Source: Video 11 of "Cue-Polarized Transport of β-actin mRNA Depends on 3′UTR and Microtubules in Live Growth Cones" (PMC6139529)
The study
The authors film fluorescent RNA in living Xenopus laevis retinal ganglion cell axons and growth cones, mostly to ask how RNA moves there and how the guidance cue Netrin-1 and the cytoskeleton affect it. A separate part looks at the cell's own RNA, labelled broadly by injecting fluorescent UTP into early embryos.

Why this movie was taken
It belongs to that separate part, in which live organelle dyes are imaged together with the labelled RNA to help identify RNA-containing structures. Axons are growing in culture; no Netrin-1 treatment is mentioned for this experiment. Two channels are overlaid in one panel: magenta is most likely RNA labelled with Cy3- or Cy5-UTP (all RNA types, including ribosomal), and green most likely ER-Tracker, a dye for the endoplasmic reticulum. The colours are not labelled in the file and the movie has no descriptive caption; the identification rests on file number and text. The printed clock runs from 0 to 22.274 s over 15 frames, about 1.6 s apart. No scale bar is visible.

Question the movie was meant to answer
What shapes and movements do the RNA structures show, and how does their position relate to the ER label over time?

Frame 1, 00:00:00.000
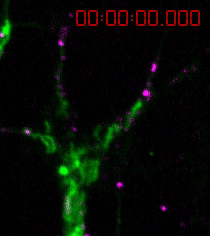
A retinal ganglion cell axon appears to end here in a growth cone: a thick shaft opens into a broader region that sends out several slender processes. The soma lies far away, so the growth cone keeps RNA of its own. Ribosomes and mRNAs travel out mainly along microtubules and can support local translation, while axonal ER, a continuous membrane network, handles calcium and lipids and, in other work, contacts ribosomes and RNA-carrying organelles. Because UTP labelling marks all RNA classes, a punctum could be an RNP granule, a ribosome cluster or RNA riding on an organelle. The movie asks whether such structures move with the ER or independently of it.

At the start, ER-Tracker (the probable label) fills the shaft and forms sheet-like and looped membranes in the growth cone, with elongated segments reaching into the processes. RNA is unevenly distributed: some overlaps ER in the shaft, including one elongated patch, but the brightest puncta sit along the thin distal processes, often at or beyond the end of strong ER signal. That suggests not all RNA is held on dense ER, though thin tubules may be too dim to detect. Isolated puncta away from the axon may lie in faint neurites or be shed material. One frame cannot distinguish attachment from proximity.

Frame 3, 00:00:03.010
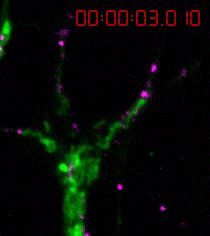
The axon is carrying an elongated RNA structure forward into the growth cone: the patch that lay along one side of the shaft advances, then travels about twice as far in the second half of the interval, and ends beside the bright ER body. It moves more than a shaft's width in 3 s and keeps its length, which favours motor-driven transport along a microtubule over diffusion. The dense ER it passes stays largely in place, so bulk ER flow probably does not carry it. Its length suggests RNA on an organelle such as a mitochondrion, but a string of granules would also fit. On the opposite side of the shaft, two small RNA puncta creep back toward the soma, several times more slowly, so the shaft carries RNA both ways at once.

In the leftward process, an RNA punctum moves outward while the ER tubule behind it lengthens, its tip staying at the punctum. They may be physically linked, or simply share a track. In the branched process to the right, ER now reaches the nearer bright punctum, whereas the farther one hardly moves, perhaps because it is anchored. ER contact thus differs among RNA structures.

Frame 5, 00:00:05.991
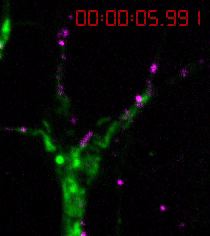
The growth cone is now carrying the elongated RNA structure past its dense ER. The rod, still intact, passes along a curved ER strand, turns toward the right-hand branch, and ends in a gap with little ER signal, moving faster in the first half than the second. Turning to align with its path fits cargo on a bending microtubule, and leaving the ER argues against dense ER as its carrier, though faint tubules may remain. Its rigid shape makes an RNA-bearing organelle more likely, but its identity is unproven.

In the right branch, the nearer bright punctum moves back toward the growth cone while the ER tip reaches past it; the farther punctum stays put. The leftward punctum also reverses, and ER now extends beyond it, which weakens my earlier suggestion that it is linked to the ER tip. RNA and ER probably share tracks here but move separately.

One isolated punctum advances steadily along a faint process, so it probably lies inside a neurite, unlike its stationary neighbour.

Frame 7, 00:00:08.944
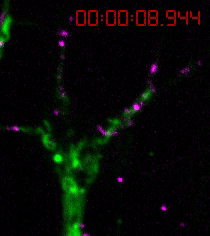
The RNA structure entering the right-hand branch now behaves as one flexible body. It first arches, then bends the other way as its leading part crosses the ER strand at the branch base, while its rear still projects into an ER-poor gap. That corrects my calling it rigid: a pliable tubular organelle carrying RNA, perhaps a mitochondrion or endosome, fits better, though linked granules remain possible, and in retinal axons in vivo UTP-labelled RNA and mitochondria were distinct structures that often moved side by side (PMC5563073). Its overlap with ER is local and new, so it may be a contact or only a crossing.

The ER remodels there too: a short separate segment appears to join the main strand, then draws in to a compact patch.

Farther along the branch, the bright punctum moves back toward the growth cone, apparently passing a smaller punctum that has been creeping outward, then stalls over ER, perhaps tethered or between motor runs. Opposite traffic can therefore probably pass in this narrow branch. The leftward punctum heads outward again, so its movement is bidirectional, as with opposing motors. A dimmer punctum, probably the same one throughout, speeds across the ER-poor region. The isolated punctum I placed in a neurite barely advances now.

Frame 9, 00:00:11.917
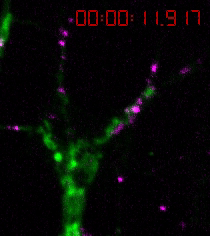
The RNA-bearing body crosses the ER strand in a stop-and-go run. At first its rear stays in the ER-poor gap and its leading part no longer projects beyond the strand, so it pauses or slightly backs up. It then passes to the far side within about 1.5 s, straightens and lies along the ER segment. A pause at a crossing, then a fast run, fits motor-driven cargo meeting an obstacle or switching microtubules. Its earlier overlap therefore looks more like part of a crossing than stable attachment. Alignment with the ER now could be a real contact, as organelles make in other cells, or simply a shared track in a narrow branch.

The ER beside it has become a thicker, more continuous segment, and the farther ER patch creeps outward. The bright RNA punctum between them makes only a small outward-and-back excursion, consistent with tethering. The faster dim punctum in the ER-poor region slows and fades, perhaps leaving focus. The leftward punctum largely pauses.

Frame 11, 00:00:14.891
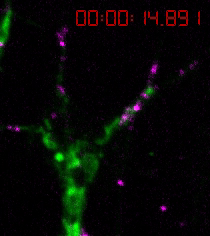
The axon keeps carrying the RNA-bearing body outward, now more evenly. The body slides about its own length along the right-hand branch while the neighbouring ER strand straightens but its end barely advances. This favours a shared track over the stable contact I considered last time. The body now lies in the gap between that strand and the next ER patch, overlapping ER around the nearly stationary bright punctum. It could be docking there, but signals in so narrow a branch can overlap without touching.

The smaller RNA punctum that already lay just beyond the bright one moves on outward and reaches the farther, almost fixed ER patch. It speeds up after a long stretch of little movement, so RNA in the branch can pause and then resume its run while its bright neighbour stays put.

In the long, ER-poor process, the outermost punctum moves steadily back into the distal RNA cluster, suggesting retrograde transport or actin flow. The isolated punctum shifts away from the growth-cone tip, then nearly stops, supporting movement inside a neurite. The leftward puncta show little net travel.

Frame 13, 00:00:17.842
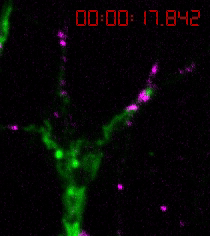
The RNA-bearing body catches up with the bright punctum in the right-hand branch. Their signals merge within about 1.5 s, then separate into a broad cluster beside the nearly fixed distal ER patch, where the small punctum had already arrived, and a compact, elongated spot nearer the growth cone. The body probably passed, since that would continue its outward course and leave the punctum displaced slightly backward. This is not secure: the body and punctum carry similar total RNA signal, so brightness does not say which is which, and the cluster gains more signal than the body alone had carried. The punctum might have run ahead, or the two may have exchanged material. Part of the proximal spot's length may come from a dim, nearly stationary RNA punctum that already lay there.

The main ER strand now reaches the proximal RNA spot, having probably extended or fused with the ER patch that lay between them. In the leftward process, ER draws back from the RNA, which barely moves, further evidence that the two are not rigidly coupled. One RNA punctum in the long process becomes two dimmer ones, possibly by splitting. The isolated punctum resumes moving steadily back alongside the shaft, while its neighbour stays still.

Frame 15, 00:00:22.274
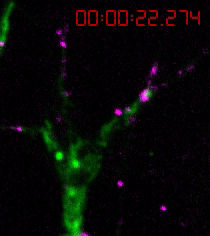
The right-hand branch now carries RNA away from the crowded site while other RNA halts there: the broad cluster stops beside the nearly fixed distal ER patch, so docking there is possible, while the proximal spot heads back toward the growth cone. The proximal spot stretches, with its brighter end leading, then resolves into a bright punctum and a dimmer one left over ER. The dimmer one lies where a dim, nearly stationary punctum sat before the encounter, so two overlapping structures have probably just come apart, although fission or partial cargo release is not excluded. The bright punctum averages a slower speed over the last, longer gap.

The ER strand, continuous at first, thins and appears to break beside the retreating punctum, so any fusion was brief or a faint tubule remains.

The leftward punctum moves inward and overlaps ER again, while the ER between it and the growth cone thins; the tubule and the RNA thus meet once more without having stayed together. The isolated punctum reverses while its neighbour stays still. Over 22 s, RNA structures repeatedly meet ER in shared narrow spaces, but most move independently of it, as RNA granules did in other retinal ganglion cell axons imaged with ER-Tracker (PMC6333918).

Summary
The growth cone receives RNA from the axon shaft and passes it into its branches, while the ER network provides a membrane scaffold that reshapes in the same narrow spaces. At 0 s, an elongated RNA structure lies along ER in the shaft. It moves forward past dense ER into an ER-poor gap by 6 s, bends as it crosses an ER strand at about 9 s, and lies along that strand in the right-hand branch by 11.9 s. Its directed, stop-and-go movement favours motors on microtubules, although no motor or track is labelled. Meanwhile a small punctum on the other side of the shaft creeps back toward the soma until about 12 s. Near 16 s the elongated structure's signal merges with a bright punctum, and by 17.8 s two structures separate: a broad cluster stays at the distal ER patch to 22.3 s, while a compact punctum moves back toward the growth cone. Elsewhere, some puncta reverse and others stay put. ER tubules extend, thin and seem to join or break, while the ER-rich shaft stays largely in place.

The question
The movie answers this partly. RNA occurs as compact puncta, broader clusters and one flexible, elongated body. Some structures barely move, some shuttle in both directions, and the elongated body travels outward in runs and pauses. Their relation to ER changes: the body overlaps ER at 0 s, leaves it by 6 s, lies alongside it at 11.9 s and moves beyond the strand by 14.9 s. From 17.8 s a cluster lies against an ER patch that has hardly moved since 11.9 s, so docking there is possible. Independent movement is clearest at 6 s, and fits other work in which RNA granules lay close to ER but moved independently of it in retinal ganglion cell axons (PMC6333918). Physical contact and organelle identity remain unresolved, because narrow branches force overlap, faint tubules may be missed and the channel identities are inferred.

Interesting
First, the distal ER patch may be a stopping site for RNA: a small punctum reaches it by 14.9 s and the broad cluster by 17.8 s, still there at 22.3 s. In retinal axons in vivo, docked RNA marks sites where branches emerge and actin is made locally (PMC5563073), but this site could simply be a crowded bend. Confidence is low. Count arrivals and dwell times across many branches, with a nascent-peptide reporter and an ER–ribosome proximity assay.

Second, a compact, round body carrying the ER dye moves from the growth-cone base toward the leftward process by 6 s, advances little further by 11.9 s, then stays nearby. It could be folded ER or another organelle that takes up the dye. The movement is fairly certain, the identity is not. Test it with a genetically encoded ER marker plus lysosome and lipid-droplet labels.

Third, RNA signals merge near 16 s and separate by 17.8 s. This could be passing, or exchange and fission. The distal cluster gains more signal than the elongated body had carried, which hints at exchange, but the brightest signals are clipped, so confidence is low. Bleach one structure before the encounter and image faster in three dimensions, with mitochondrial and endosomal markers.

